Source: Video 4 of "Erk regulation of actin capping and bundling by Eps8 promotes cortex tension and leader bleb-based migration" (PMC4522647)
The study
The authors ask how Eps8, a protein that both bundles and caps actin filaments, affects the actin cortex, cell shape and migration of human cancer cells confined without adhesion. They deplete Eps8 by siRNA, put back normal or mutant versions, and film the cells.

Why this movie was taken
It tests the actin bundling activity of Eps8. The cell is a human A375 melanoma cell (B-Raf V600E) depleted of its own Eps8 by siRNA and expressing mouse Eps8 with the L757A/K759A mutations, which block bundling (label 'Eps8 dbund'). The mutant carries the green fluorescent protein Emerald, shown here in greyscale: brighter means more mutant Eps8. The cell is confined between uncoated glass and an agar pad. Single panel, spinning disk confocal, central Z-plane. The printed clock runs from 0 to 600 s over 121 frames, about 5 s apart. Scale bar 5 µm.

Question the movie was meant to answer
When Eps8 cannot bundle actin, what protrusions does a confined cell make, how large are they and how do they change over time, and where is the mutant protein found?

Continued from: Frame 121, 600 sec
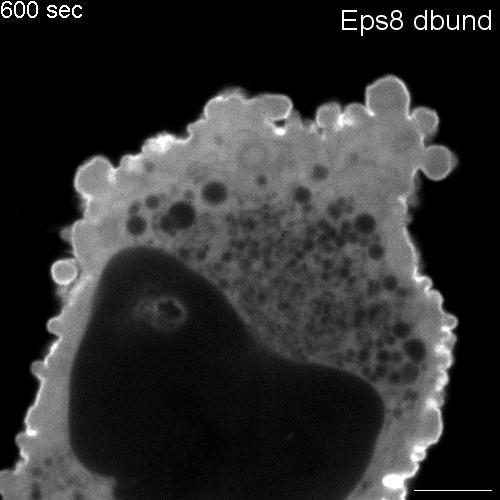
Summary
Myosin tension in the actin cortex pressurises the cytoplasm. Where membrane detaches or cortex breaks, pressure inflates a bleb, then rebuilt cortex halts and retracts it. This cell ran that cycle repeatedly at one end for 600 s. Blebs inflated within about 5 to 10 s with little or no mutant Eps8 rim. Within another 5 to 10 s the rim became clearly brighter than the bleb's interior, consistent with new cortex assembly. Growth then nearly stopped, even after the old cortex at the base cleared, as in the central bleb from 130 to 155 s. Withdrawal took tens of seconds: the left-flank bleb born at 150 s retreated at about 2 to 3 µm per minute after 225 s and was a bright knot by 275 s, probably through myosin contraction. Contracted cortex often failed again, at the centre at 385 s, the left shoulder at 440 s and the upper right at 505 s. Release sites kept changing, no leader bleb formed, and the nucleus shifted only about 0.7 µm.

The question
This cell made many short-lived, rounded blebs, mostly 2 to 4 µm wide. The largest single blebs reached about 4 to 4.5 µm (for example at 140, 215 and 405 s), and the 7 µm protrusion at 30 s was a merged cluster that later shrank. Mutant Eps8 filled the cytoplasm but was largely excluded from the nucleus. It lined the cell edge and older bleb rims, and was brightest in folds, clefts and bleb bases (0, 250 and 600 s). Its capping activity may target it there: in vitro this double mutation abolishes bundling but keeps barbed-end binding close to normal (PMC2879411). The movie answers clearly for this cell, but only partly whether lost bundling is the cause. In the paper's other movies, a confined cell expressing normal Eps8 kept one leader bleb, about 30 µm long, for 300 s, and a depleted cell with capping-deficient Eps8 made lobes more than 10 µm wide over hours. That contrast supports a need for bundling. However, each is one cell, filmed differently in part, and neither actin nor remaining endogenous Eps8 is shown here.

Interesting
1. Old cortex at bleb bases cleared in 5 to 10 s at some sites but about 40 s at the left flank, often after the new rim formed. Clearance may depend on local cortex density, tension or severing; ADF and cofilin-1 speed bleb retraction in confined melanoma cells (PMC8253594). The timing difference is fairly sure; its cause is not. Image actin and myosin together, and perturb cofilin or myosin.

2. Large blebs stayed at one end while the flanks made only small bumps, so the cell may be polarised in membrane attachment or cortical tension even without a leader bleb. The pattern is sure within this field, though the opposite end is out of view. Image the whole cell with ezrin and myosin markers, and weaken cortex locally by laser.

3. A faint, irregular ring of mutant Eps8 persists inside the nucleus from 0 to 600 s. It could be a cytoplasm-filled invagination or protein around a nucleolus. The confined cell with normal Eps8 also shows bright signal within its nucleus, so the mutation need not be the cause, though the two structures may differ. Its presence is sure, its identity unknown. Take Z-stacks with lamin and nucleolar markers, and include an Emerald-only control.

